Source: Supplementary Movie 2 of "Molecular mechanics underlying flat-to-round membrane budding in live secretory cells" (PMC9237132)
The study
The authors use super-resolution STED microscopy on cultured bovine adrenal chromaffin cells, a common model for exo- and endocytosis, to follow membrane shape in real time and ask which proteins act on it. Cells are held in whole-cell voltage clamp and given one 1-s depolarization (-80 to +10 mV) to trigger exo- and endocytosis.

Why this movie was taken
It follows the protein dynamin together with the membrane at one site. Green is PH-mNeonGreen, which binds PtdIns(4,5)P2 and labels the plasma membrane; red is dynamin tagged with mTFP1 (dynamin 1 in the movie legend; the main text often says dynamin 2). Stacked panels: green, red, merge. Each is a vertical (XZ) slice at the cell bottom, at a fixed Y position. Image width is 1.7 µm; in-plane resolution is about 60 nm in X, 150-200 nm in Z. Played at twice real speed; the exact frame interval is not given (26-200 ms in the study), and no clock is printed.

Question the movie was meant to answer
How does the membrane outline behave over time, and where is the dynamin signal relative to it?

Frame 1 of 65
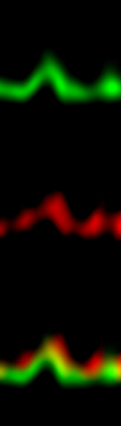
The basal plasma membrane of this chromaffin cell is bent into an open, Λ-shaped pit pointing into the cytosol, with dynamin already along it. Chromaffin cells release catecholamines and peptides when depolarization opens calcium channels and dense-core vesicles fuse; endocytosis then recovers the membrane. A flat patch can be pulled inward into a Λ, narrowed at its base into an Ω and pinched off, while a fused vesicle can leave an Ω that closes, shrinks or flattens. Dynamin is a GTPase that binds PtdIns(4,5)P2, assembles around necks and cuts them. In other work it also constricts much wider pores, and actin supplies the inward pull. The movie asks whether dynamin stays with the membrane as its outline changes.

PH-mNeonGreen outlines a continuous membrane whose pit is broadest at its mouth, roughly half a micrometre across, so no neck has formed. Dynamin covers the tip and is strongest down one flank, mostly on the cytosolic side, with separate patches over neighbouring membrane. It is therefore present before any visible constriction, although Z blur and channel alignment limit how precisely its offset can be read. One frame cannot show whether the pit is growing, stable or collapsing, or whether the depolarization has happened yet. The bright membrane spot beside it may be a second small fold.

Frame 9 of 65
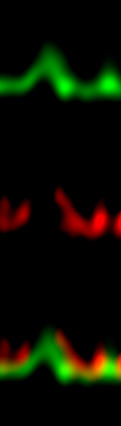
The pit stays an open Λ while dynamin leaves its tip and settles on both sides of its base, so over this interval the membrane outline is steadier than the dynamin on it. PH-mNeonGreen still traces a continuous profile, widest at the mouth, with no narrowing toward an Ω. The tip sits slightly lower for most of the interval and rises by about 0.1 µm only in the last frame, so I would not call this growth yet.

Dynamin first gathers at the tip as it thins along the near flank, the one facing the neighbouring bright membrane spot, then becomes diffuse. By the end the tip has almost none. Dynamin now covers the near flank and base, and a separate patch lies on the outer, cytosolic side of the far base; the facing edges of the two are roughly 0.4-0.5 µm apart. A patch beside the bright spot persists throughout. The Λ therefore does not need a constant dynamin cap at its tip to hold its shape; actin or other scaffolds may support it. In other work on these cells, dynamin and actin are found both at the Λ's tip and around its base [PMC10761761]. Dynamin may be exchanging with the cytosol or shifting along the membrane, though sparse, noisy signal or movement through the fixed Y plane could mimic either. No dynamin-driven constriction is visible.

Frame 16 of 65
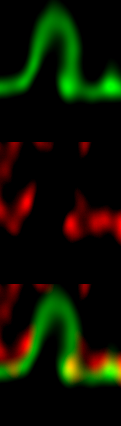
The pit is now growing inward: its height roughly doubles in a steady climb, turning the pointed Λ into a tall, round-topped dome. Continuous PH-mNeonGreen around the longer outline shows that the pit is still plasma membrane carrying PtdIns(4,5)P2. Both flanks steepen and the one facing the neighbouring spot becomes nearly vertical, but the mouth stays wide, so this is at most an early step toward an Ω. The slight rise noted earlier may have been the start of this growth.

Gradual elongation fits an inward pull, probably by actin (not imaged here), better than the abrupt opening of a fused vesicle. Membrane presumably flows in from the surrounding surface.

Dynamin does not follow the rising tip. It strengthens on the outer, cytosolic side of the far flank, while on the near flank it withdraws toward the base and overlaps the membrane there. Dynamin at both lower flanks is well placed for later constriction, but none is visible yet. Weak patches deeper in the cytosol may be unbound dynamin or noise.

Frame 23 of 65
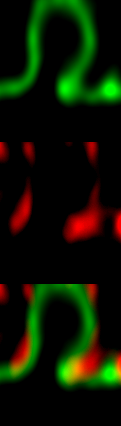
The pit has become an Ω, mainly because its body swells, with a smaller narrowing of its mouth late in the interval. The near flank bows out over its own base, and the far flank turns upright as its lower part shifts inward and its upper part outward. The lumen of the body widens from about 0.35 to 0.6 µm between the inner membrane edges, while the opening goes from about 0.4 µm at its widest to about 0.34 µm, so the pit is still widely open to the outside. The change is gradual, and the roof passes beyond the imaged window, so final height cannot be read.

Membrane must be flowing in to supply the larger outline, probably while actin keeps pulling. This continuous Λ-to-Ω sequence argues against a fused vesicle simply opening, although drift through the Y plane could contribute.

Dynamin stays on the cytosolic side of both lower flanks, and on the near side separate patches merge into a wedge beneath the overhang. That placement fits dynamin helping to restrain or narrow the base while the body expands, but does not prove it. Because the mouth is still hundreds of nanometres wide, dynamin here is not a tight collar on a thin neck.

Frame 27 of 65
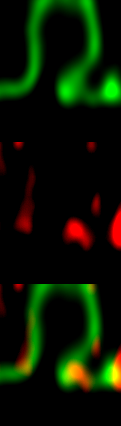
The Ω becomes more pronounced mainly because its body widens, while its mouth hardly narrows: constriction has nearly stalled. PH-mNeonGreen shows the near flank bulging further over its base and the far flank bowing slightly outward above a sharper corner at the surrounding membrane. The lip holds position, so the lumen stays open. Membrane probably still flows through the mouth into the body. Something may be restraining the rim, with dynamin and actin as candidates, but this movie cannot separate them.

On the near side, the dynamin wedge resolves into a compact, bright patch overlapping the lip and a weaker patch higher on the flank, and the cytosolic gap between them clears. Far-flank dynamin dims and ends closest to the base corner. Dynamin is thus more confined to the rim, plausibly through local exchange or rearrangement, yet this brings no matching constriction. The stronger dynamin beside the neighbouring membrane spot, cut off by the window, suggests recruitment there is regulated separately.

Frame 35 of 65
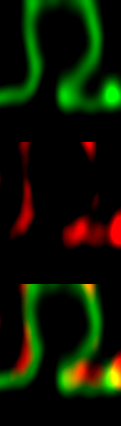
The pit becomes a more symmetrical Ω, and its mouth narrows briefly and then partly relaxes. The far flank, nearly straight before, now curves inward just above its base and outward higher up, so the body overhangs both sides of its mouth. The body widens by several tens of nanometres. The opening tightens from about 0.33 to 0.27 µm by the middle of the interval and then widens back to about 0.3 µm. These steps are close to the resolution limit, but they suggest that early constriction is reversible rather than ratcheted. On the near side, PH-mNeonGreen separates flank from base more clearly, leaving a sharper hairpin at the lip.

Dynamin's confinement to the near rim, noted last time, proves short-lived. It spreads along the near flank and toward the neighbouring membrane spot, then the flank extension fades, leaving a rim patch and weaker signal in the cytosolic cleft. Far-flank dynamin strengthens outside the new inward bend as the mouth tightens, which fits a role in shaping or supporting it. These rapid changes suggest local exchange rather than a fixed collar, though sparse signal could exaggerate them. Actin may supply the sustained force.

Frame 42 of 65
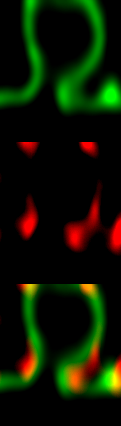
The Ω constricts clearly in this interval, while its body still rounds and widens: the mouth narrows from about 0.3 to 0.21 µm. PH-mNeonGreen shows the far flank's inward bend deepening and the near flank just above the lip leaning toward it, with the far side moving somewhat more. The pit is not sealed. The faint PH signal now first appearing in the gap could be blur, or membrane bordering the mouth at neighbouring Y positions.

Dynamin rearranges as the mouth narrows. On the far flank, the long streak shortens into a compact patch on the cytosolic side of the inward bend. On the near side, the rim patch persists and the cleft toward the neighbouring membrane largely clears, while a flank strand strengthens over several frames until it joins the rim. Dynamin therefore brackets both sides of the mouth, and the far patch shifts inward with its flank, which fits gradual constriction of a wide pore, probably alongside actin-generated force. Separate dynamin on the upper shoulders shows it is not exclusive to the mouth.

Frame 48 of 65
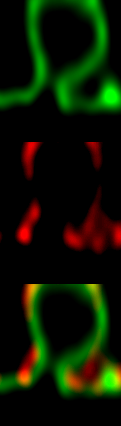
The Ω keeps constricting: its mouth pinches from about 0.2 µm to roughly 90 nm, approaching the in-plane resolution limit, while the body keeps nearly the same width. Most of this happens in the first few frames, and the gap then holds. The far flank does most of the moving, shifting its inward bend toward the near lip. The near flank reaches further over its base, opening a clearer cytosolic pocket beneath it. Weak PH-mNeonGreen, about a third as bright as the flanks, now bridges the narrowest point, but overlapping blur from two close membranes would look the same, so closure is not shown.

Dynamin stays on the cytosolic side of both flanks without building up steadily. The far patch shrinks, recovers and elongates along the bend. The near-rim patch breaks up, brightens again, then ends weaker and spread through the pocket. Narrowing therefore tracks dynamin's position better than its amount, consistent with dynamic dynamin helping actin squeeze the pore. The streaks extending down the shoulders are too recent to interpret.

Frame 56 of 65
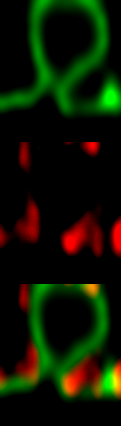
The Ω closes nearly to the resolution limit, after a brief hesitation: the gap between its flanks first relaxes by about 50 nm for a couple of frames, then shrinks again until PH-mNeonGreen on the two flanks merges. The junction is continuous but still dimmer than the flanks, at roughly two-thirds of their brightness. The far flank again moves somewhat more than the near one, which straightens into a slope above a lip that stays put, so the broad pit becomes a rounded body tapering to a point. A pore narrower than about 60 nm could remain. The body is still joined to the surface membrane, so fission is not shown.

Dynamin lies on the cytosolic side of both flanks throughout, but the two sides change differently. The far patch is compact and bright before the flanks meet, then dims and spreads upward, ending slightly off the membrane. Near-side dynamin begins diffuse and concentrates at the lip as the gap disappears. The facing edges of the two patches draw together from about 0.35 to 0.27 µm just before and during the merger, so dynamin moves in with the closing mouth even as each patch changes shape and brightness. This fits dynamin helping to squeeze the pore, probably with actin, through changing patches rather than steady accumulation.

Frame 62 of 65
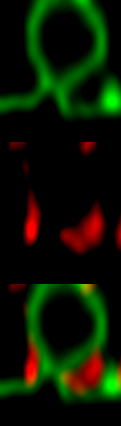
The junction at the base of the Ω finishes merging: its PH-mNeonGreen, dimmer than the flanks at first, becomes at least as bright as they are along the narrowest stretch by the last frames. The two membranes have therefore come closer still. The body rounds slightly as the far flank bows outward above the junction. There is neither a gap reopening nor a vesicle separating from the surface. Any remaining pore is probably below about 60 nm wide, and fission is still not shown.

Dynamin keeps rearranging around this tightening junction. On the far flank, it quickly condenses into a bright patch just outside the base, then elongates upward; a thin strand briefly links it to dynamin on the shoulder before fading. On the near side, the bright lip signal weakens within a few frames, and the dynamin peak moves into the cytosolic pocket and higher beneath the overhang, leaving a weaker tail at the lip. The last tightening and the closed shape therefore do not need strong dynamin on both sides at every moment. Local exchange probably continues, with actin perhaps holding the constriction, though movement of dynamin through the Y plane could contribute.

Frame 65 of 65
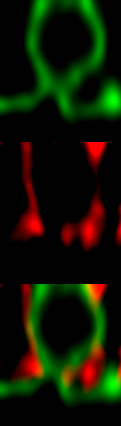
The Ω ends the movie closed-looking but still joined to the surface. PH-mNeonGreen on the flanks stays merged at the base, while the upper body becomes slightly taller and steeper-sided, and the near flank kinks just above the junction. The body is thus still being reshaped, perhaps by continued pull from actin. A pore below about 60 nm could persist, and no fission is seen.

On the far side, dynamin's peak shifts toward the junction in the last frame, while a strand now runs up the flank to the shoulder. On the near side, dynamin splits into a weak lip patch and a stronger patch in the cytosolic pocket, with a bright patch at the shoulder. These changes within a frame or two fit exchange, though out-of-plane movement could contribute.

Across the movie, the membrane went from Λ to open Ω to apparently closed Ω, with shifting dynamin mostly on its cytosolic side, flanking the mouth as it narrowed. This supports, but cannot prove, dynamin-assisted constriction of a wide pore.

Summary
After depolarization, chromaffin cells release hormone by vesicle fusion and retrieve membrane by endocytosis. In other work on these cells, retrieval is mostly the closing of Ω-shaped pits that already exist or come from fusion, and the full flat-to-Λ-to-Ω sequence is less common [PMC10761761]. Here plasma membrane carrying PtdIns(4,5)P2 goes from Λ to Ω at one site. No clock is printed; the published interval range puts 65 frames at roughly 2-13 s.

The membrane began as an open Λ (frame 1) and held that shape to about frame 8. It grew into a tall dome, about 1.1 µm high, by frame 16 and an open Ω by frame 23, mainly by swelling. The mouth then stayed near 0.3 µm, with a brief dip around frame 31, until frame 35. It constricted to about 0.21 µm by frame 42 and about 90 nm by frame 46, relaxed slightly around frames 50-51, and was no longer resolved from frame 54. The junction became as bright as the flanks by about frame 60 and stayed joined to frame 65 without visible fission.

Gradual inward growth fits a pulling force, probably actin, fed by surrounding membrane. Dynamin was present before any neck existed. It left the tip by frame 9 and then kept rearranging on the cytosolic side of both flanks, where it could help squeeze the pore. When the stimulus occurred cannot be read.

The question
The outline changes from Λ to open Ω to apparently closed Ω, shown best by frames 1, 23, 42, 48 and 56; frame 65 shows the closed-looking shape persisting. Dynamin starts along the Λ, covering its tip and one flank. From frame 9 it lies mainly outside the pit, beside both lower flanks. Its two sides draw together as the mouth narrows: their facing edges are about 0.46 µm apart around frame 23 and about 0.3 µm apart in frames 55-65. The two trends agree over the movie but not from frame to frame. A later review by the study's group reads dynamin flanking and moving with the narrowing base and pore as constriction by dynamin, and notes that blocking dynamin inhibits the Λ-to-Ω step [PMC10761761].

The movie answers clearly for the outline and for dynamin's general position in this slice. It answers only partly for their exact contact, given Z blur and channel alignment. On its own it does not show that dynamin causes the constriction, or that the pore is sealed: an opening below about 60 nm could remain. The basal membrane also sinks about 0.2 µm in the window after frame 27, so some drift is likely.

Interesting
Closure is lopsided: from frame 42 the far flank moves somewhat more than the near one, and the near lip, next to a persistent bright membrane spot, hardly moves inward at all. That spot may mark an anchor or a stiffer cortex. Moderate confidence, as one Y plane could mislead. Volumetric imaging with an actin label, then local actin disruption, would test it.

PH-mNeonGreen at the near lip falls by over 40% between frames 35 and 56-65, starting about frame 40, before the flanks meet, while the far flat membrane dims much less. This could be simply less overlap of folded membrane, or local PtdIns(4,5)P2 loss; in other work its conversion to PI4P helps dynamin close pores [PMC12526769]. Low confidence; a PI4P sensor and a lipid-independent membrane marker imaged alongside would separate them.

Dynamin also occupies the upper shoulders, and strands joining shoulder to base come and go (frames 33, 50, 60 and 65). Dynamin may act along the flank, perhaps with actin, or this may be unbound protein. Low to moderate confidence; imaging actin with dynamin, and comparing a PtdIns(4,5)P2-binding mutant, would help.

